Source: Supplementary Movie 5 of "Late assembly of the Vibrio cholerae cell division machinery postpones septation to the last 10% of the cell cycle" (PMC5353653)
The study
The authors tag division proteins and a cell pole protein of the comma-shaped bacterium V. cholerae with fluorescent proteins and follow their positions as cells grow on agarose pads.

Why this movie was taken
It compares two markers in the same living cell. Strain N16961 carries DsbAss-mCherry-SPOR (red), an exported periplasmic domain that binds denuded glycan strands of the cell wall and is used as a septation marker, and HubP-sfGFP (green), a cell pole protein. Cephalexin, which inhibits FtsI, blocks wall constriction while growth and chromosome replication continue, so cells become filaments. The frames show the same field twice, one above the other, with the cell body dark: red signal in the upper panel, green in the lower; the assignment to SPOR and HubP is inferred from the fluorophores. The matching figure has one frame every 4 min at 30 °C. No clock or scale bar is visible in the supplied frames.

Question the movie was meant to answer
Where does each marker appear along the cell as it elongates, and how do the two compare in timing?

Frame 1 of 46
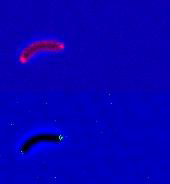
This is a single *Vibrio cholerae* cell, a curved rod whose peptidoglycan wall keeps its shape. Normally an FtsZ ring at midcell recruits the division machinery, FtsI crosslinks septal wall, and amidases strip peptides from glycan strands so the daughters can separate. SPOR, exported to the periplasm, binds those denuded strands and so reports septal wall remodelling. HubP is a membrane-spanning polar organiser with a periplasmic peptidoglycan-binding LysM domain; in other work it anchors the chromosome I origin machinery, chemotaxis proteins and flagellar regulators at the pole, and reaches the division site late so that new poles inherit it. With FtsI blocked by cephalexin, the cell should elongate without dividing, which tests whether each marker can still mark future division sites, and in what order.

At the start the cell is short, with no constriction. SPOR lines the cell outline, as expected for a periplasmic protein, and is enriched at both poles with no midcell band, so septal remodelling is not detectable yet. The polar enrichment may be denuded glycan left from earlier divisions. HubP is concentrated at one pole, with only a faint speck at the other and none at midcell. The stronger pole is probably the old one, although its history was not filmed.

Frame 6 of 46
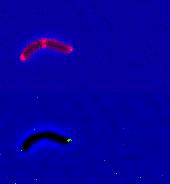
The cell has begun remodelling its wall at midcell while still elongating. A SPOR band first appears faintly across the middle at frame 4, about 12 min in if frames are 4 min apart, and strengthens through frames 5 and 6. SPOR binding implies that denuded glycan is accumulating there, probably because a division ring has assembled and amidases are trimming peptides from locally made wall. The cell does not narrow at the band, and it has lengthened by roughly a fifth, consistent with FtsI inhibition blocking constriction but not growth. How glycan becomes denuded despite cephalexin is not shown; residual FtsI activity, or synthesis by other enzymes, could supply the substrate.

HubP stays concentrated at the same pole and shows no midcell focus, so SPOR marks this site first. The weak speck at the opposite pole recurs in every frame, so it is probably a small HubP pool rather than noise.

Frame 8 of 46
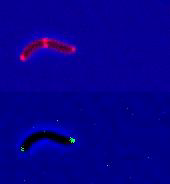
HubP is building up at the weaker pole, so the cell is moving from a nearly one-sided to a two-sided polar pattern. The single speck there at frame 6 becomes a small cluster by frame 8, while the stronger pole also brightens and stays dominant. In other work HubP accumulates gradually at the new pole as the cell cycle proceeds, which fits this being the younger pole. Newly made HubP probably diffuses in the membrane until it is captured there. Because both foci brighten together, a change in display scaling could account for part of the gain.

SPOR holds its band at midcell, and the cell is still as wide there as alongside, although it has lengthened by several per cent. The division site therefore persists, with denuded glycan retained or renewed, but does not constrict. Faint HubP specks near midcell at frames 7 and 8 are no stronger than the background specks, so HubP recruitment there cannot yet be claimed.

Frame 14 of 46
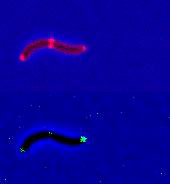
HubP is probably beginning to reach the division site, well after SPOR. Specks at the SPOR band are no stronger than background at frame 10, stand out first at 11, fade at 12 and are clear again at 13 and 14, mostly on the same side of the cell; this recurrence sets them apart from the scattered background specks. If so, HubP trails SPOR by about seven frames, about 28 min at 4 min per frame. The signal is still tiny beside that at the dominant pole, so an earlier arrival below detection is possible. HubP may be capturing local peptidoglycan or a late divisome component; either way, its arrival would not require constriction, since the cell has not narrowed there.

The SPOR band remains narrow and central while the cell lengthens by nearly a fifth, so both halves are elongating similarly around a stable site. The filament now bends into an S, perhaps a projection of helical growth. HubP at the weaker pole flickers from frame to frame, dimmer at frame 14 than at 13, but averages nearly four times its level in frames 1 to 6, against roughly a doubling at the dominant pole. The younger-looking pole has therefore gained HubP in real terms, beyond what a shared change in display would give.

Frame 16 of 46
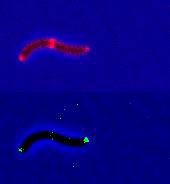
HubP now probably spans the division site rather than touching one side of it. Its specks sat along one edge of the SPOR band at frame 14, scattered a little around it at frame 15, and by frame 16 lie at both edges with one between, roughly in line across the cell. A membrane protein captured around the circumference would look like this, which fits HubP binding a ring-shaped wall or divisome target. The specks are only a pixel or so each, however, so a complete ring is not shown. Fainter specks in one half at frame 15 and in the other at frame 16 do not recur in place, so they mark no new site.

SPOR still forms one strong band, and the cell lengthens by about 5% without narrowing there. Wall growth therefore continues along the filament while constriction stays blocked. HubP at the weaker pole brightens at frame 15 and partly fades at 16, again fluctuating without a clear trend.

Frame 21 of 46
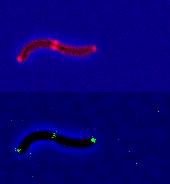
HubP is now accumulating at the division site, which strengthens the earlier tentative call of recruitment. Its specks recur beside or across the SPOR band in every frame and remain sparse through frame 20. By frame 21 they form a brighter cluster across much of the cell width, though still weaker than either polar focus. This clear cluster trails the first SPOR band by about 17 frames, or 68 min at 4 min per frame. Slow build-up from the first specks, rather than a sudden arrival, fits best. HubP may need a mature site, with enough modified peptidoglycan or a late divisome partner, or its own supply may limit the rate; completed constriction is not needed.

SPOR still marks one site, so denuded glycan is retained or renewed there. The band turns with the cell as the filament bends and stays roughly square to the local axis, as expected of a ring fixed in the wall. The cell lengthens by roughly a tenth without clear narrowing, and no second site appears. The dominant HubP pole fluctuates, so a transfer of protein from pole to midcell cannot be inferred.

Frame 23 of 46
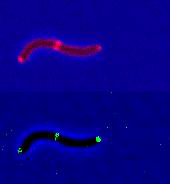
HubP is consolidating at the division site. Its midcell cluster shrinks to a patch near one edge at frame 22, then by frame 23 is brighter and covers much of the cell width. It is therefore still growing unevenly, but it stays at the SPOR band throughout. At frame 23 both markers are strongest on the same side of the cell, which fits HubP being held by the locally modified wall or by a divisome part near it. A tilted ring could also produce this match. The polar HubP foci brighten too, so greater supply or display scaling may contribute to the midcell gain, and protein need not be leaving the poles.

SPOR is stronger at the pole with less HubP. If polar denuded glycan is a remnant of the last division, this supports that pole being the younger one.

The cell lengthens by about 5%, with no clear constriction and no second site, so growth continues around one persistent, blocked division site.

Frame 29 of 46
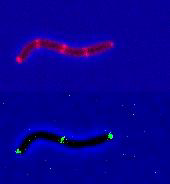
The filament has opened a second generation of division sites. SPOR forms a band midway along the half with the weaker HubP pole, faintly from frame 24 and clearly by 26. The other half gains a band at about frame 27, distinct by 28 to 29, slightly nearer the original site than the pole. Each half thus behaves roughly like an undivided daughter selecting its own midcell. Chromosome segregation probably frees these positions for FtsZ; in *V. cholerae* the division inhibitor SlmA binds both chromosomes outside their terminus domains, so its clearance has been proposed to time FtsZ-ring assembly [PMC9140986]. The offset of roughly 8 to 12 min shows that the halves are not strictly synchronous despite sharing a cytoplasm.

HubP remains a compact cluster at the original site. A pair of faint HubP specks lies beside the older new band at frame 28, about four frames after SPOR, but it is not clear at 29, so recruitment there is possible rather than shown. Nothing above background marks the younger band. SPOR again comes first.

The cell lengthens by about 16% without clear constriction. The original SPOR band has weakened, from about 2.5 to 2.1 times the surrounding envelope, perhaps because the new sites share a limited SPOR pool.

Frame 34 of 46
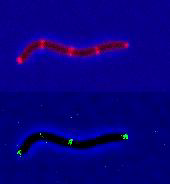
HubP is probably now reaching the older of the two second-generation sites, the one in the half with the weaker HubP pole. Faint specks lie at or beside that SPOR band in every frame from 30 to 34, and the signal strengthens overall. Counting from SPOR's first appearance there at frame 24, the lag is about six frames (24 min at 4 min per frame), or four if the isolated specks at frame 28 were the first; both are no longer than the delay at the first site. This supports recruitment that follows each site's own wall remodelling, although the specks are still tiny. At the younger site, HubP specks appear near the band only at frame 33 and are gone at 34, so recruitment there is not established.

SPOR now marks all three sites about equally, the younger quarter site having caught up by frame 33. The bands divide the filament into four roughly equal segments, between 22 and 27% of its length, each probably one blocked daughter's length. The cell lengthens by about 13% with no visible constriction, while HubP persists at midcell and fluctuates there and at the poles.

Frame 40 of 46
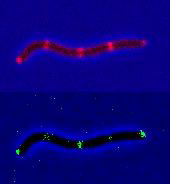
HubP is now being recruited to the youngest division site too, so all three sites have acquired SPOR first and HubP later. In the half with the dominant HubP pole, HubP lies at the SPOR band at frame 35, is off the band at 36, and is then present in every frame from 37 to 40, moving outward with the band as the filament lengthens, which random background would not do. This trails SPOR's first appearance there by about eight to ten frames, or 32 to 40 min at 4 min per frame, similar to or slightly longer than the lag at the other two sites. The youngest site briefly holds a cluster at 37 and 38 before thinning again. At the older quarter site HubP jumps at frame 35 and its specks now spread across much of the cell width. HubP remains by far the strongest at the original midcell, as expected if it slowly accumulates on maturing septal wall or a late divisome partner; the two younger sites do not rank reliably by age.

SPOR strengthens at the youngest site to about three times the surrounding envelope, the highest of the three, implying more denuded glycan there. The filament lengthens by about 15% in four roughly equal segments, without visible constriction or new bands.

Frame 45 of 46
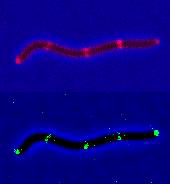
HubP is consolidating at the youngest division site, in the half with the dominant HubP pole. Its sparse specks there become a compact cluster at frame 42 and stay on the SPOR band through 45, about 60 min after SPOR first appeared at 4 min per frame. This cluster now matches HubP at the older quarter site, which also gains, while the original midcell still has most. Site age is probably not the only control: the amount of modified wall, or of a late divisome partner, may also set HubP capture. SPOR is strongest at the youngest site and dimmer and more oblique at the older quarter site, where HubP is stretched along the same slant, as expected if both follow one tilted ring. Midcell still shows that SPOR and HubP levels need not match.

The filament lengthens by about 10%, and the bands keep their relative positions, so all four segments grow at similar rates. No band constricts and no new one appears, so HubP recruitment continues without septum closure. Stray HubP specks between sites do not persist.

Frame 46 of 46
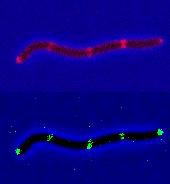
The filament ends the movie still growing, with HubP held at both poles and all three blocked division sites. It lengthens by about 2%, and each SPOR band keeps its HubP cluster without constricting. HubP now extends across more of the cell width at midcell, and it lies near both edges at the youngest site. This fits capture around the circumference, but a one-frame change in such small clusters could be flicker.

SPOR remains strongest at the youngest site, about 2.9 times the surrounding envelope, and weaker at midcell, about 2.0 times, where HubP is most abundant. Midcell peaked near 2.7 and fell mainly as the second-generation sites opened, so the decline is real. Denuded glycan may be partly processed as a site ages, or the new sites may draw on a limited SPOR pool.

Across the movie, SPOR precedes detectable HubP at every site: by about 28 min at midcell, 16 to 24 min at the older quarter site and roughly 32 min at the younger, at 4 min per frame. HubP therefore does not need a closed septum to mark a future pole. The order fits recruitment by modified wall or a late divisome partner, but does not separate them.

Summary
A *Vibrio cholerae* cell remodels its wall at midcell before dividing, and the new poles later carry HubP. Here cephalexin blocks FtsI, so the cell elongates about 3.2-fold over 180 min (4 min per frame; doubling in about 110 min) without visible constriction. At the start SPOR marks the envelope and both poles, and HubP is concentrated at one pole. SPOR forms a midcell band at about 12 min, implying denuded glycan there. Small HubP specks probably join it from about 40 min and become a clear cluster by about 80 min. Each half then opens its own site: SPOR appears at about 92 min in the half with the weaker HubP pole and at about 104 min in the other. HubP follows at the first of these by about 116 min, possibly at 108, and at the second from 136 min, in every frame from 144. By the end, three unconstricted sites split the filament into four roughly equal segments, and all carry both markers. Local wall remodelling, or a late division protein, probably captures HubP.

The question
SPOR appears at both poles, then at midcell, then near the middle of each half. HubP is held at the poles and later appears at the same three sites. SPOR comes first each time: at midcell by about 28 min (SPOR frame 4, HubP frame 11), at the older quarter site by 16–24 min (frames 24 and 28–30), and at the younger by about 32 min (frames 27 and 35). The movie answers position clearly and order well for this cell, but the exact lag only partly. HubP starts as pixel-sized specks near the detection limit, so its true arrival may be earlier. In another movie of this study, apparently with the same two markers and brighter HubP, the midcell HubP signal follows the SPOR band by only about two frames, so part of the lag here may be detection. Frames 14, 34 and 46 show the sequence best. One drug-treated cell cannot give normal timing.

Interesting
The initially weak HubP pole gains a compact focus, rising from about 0.3 to 0.7 of the dominant pole's signal. A younger pole may mature without division. I am fairly confident of the gain, because a uniform display change would not alter the ratio, although clipping of the brighter pole may exaggerate it. Raw intensities in cells of known pole age would test this.

SPOR and HubP levels do not match. At frame 46 midcell has the most HubP but not the most SPOR, and the pole richer in SPOR started with less HubP. HubP's LysM domain is necessary and sufficient for pole targeting [PMC8789113], so HubP may favour older, processed wall over denuded glycan, or a protein partner may act too. In another movie of this study a second marker, probably a division protein, leaves midcell for new sites while the red band, probably SPOR, stays. A lasting SPOR band can thus be a wall mark rather than an active ring. I have low to moderate confidence. Imaging HubP lacking its LysM domain, and HubP in amidase or late-divisome mutants, would help separate these.

The half with the weaker HubP pole opens its site about 12 min earlier. The halves are equal in length to within about 1% at that moment, so length is an unlikely cause; pole age or chromosome segregation could set it. Confidence is low with one cell. Tracking FtsZ and chromosome termini in many filaments, with and without HubP or SlmA, would test it.

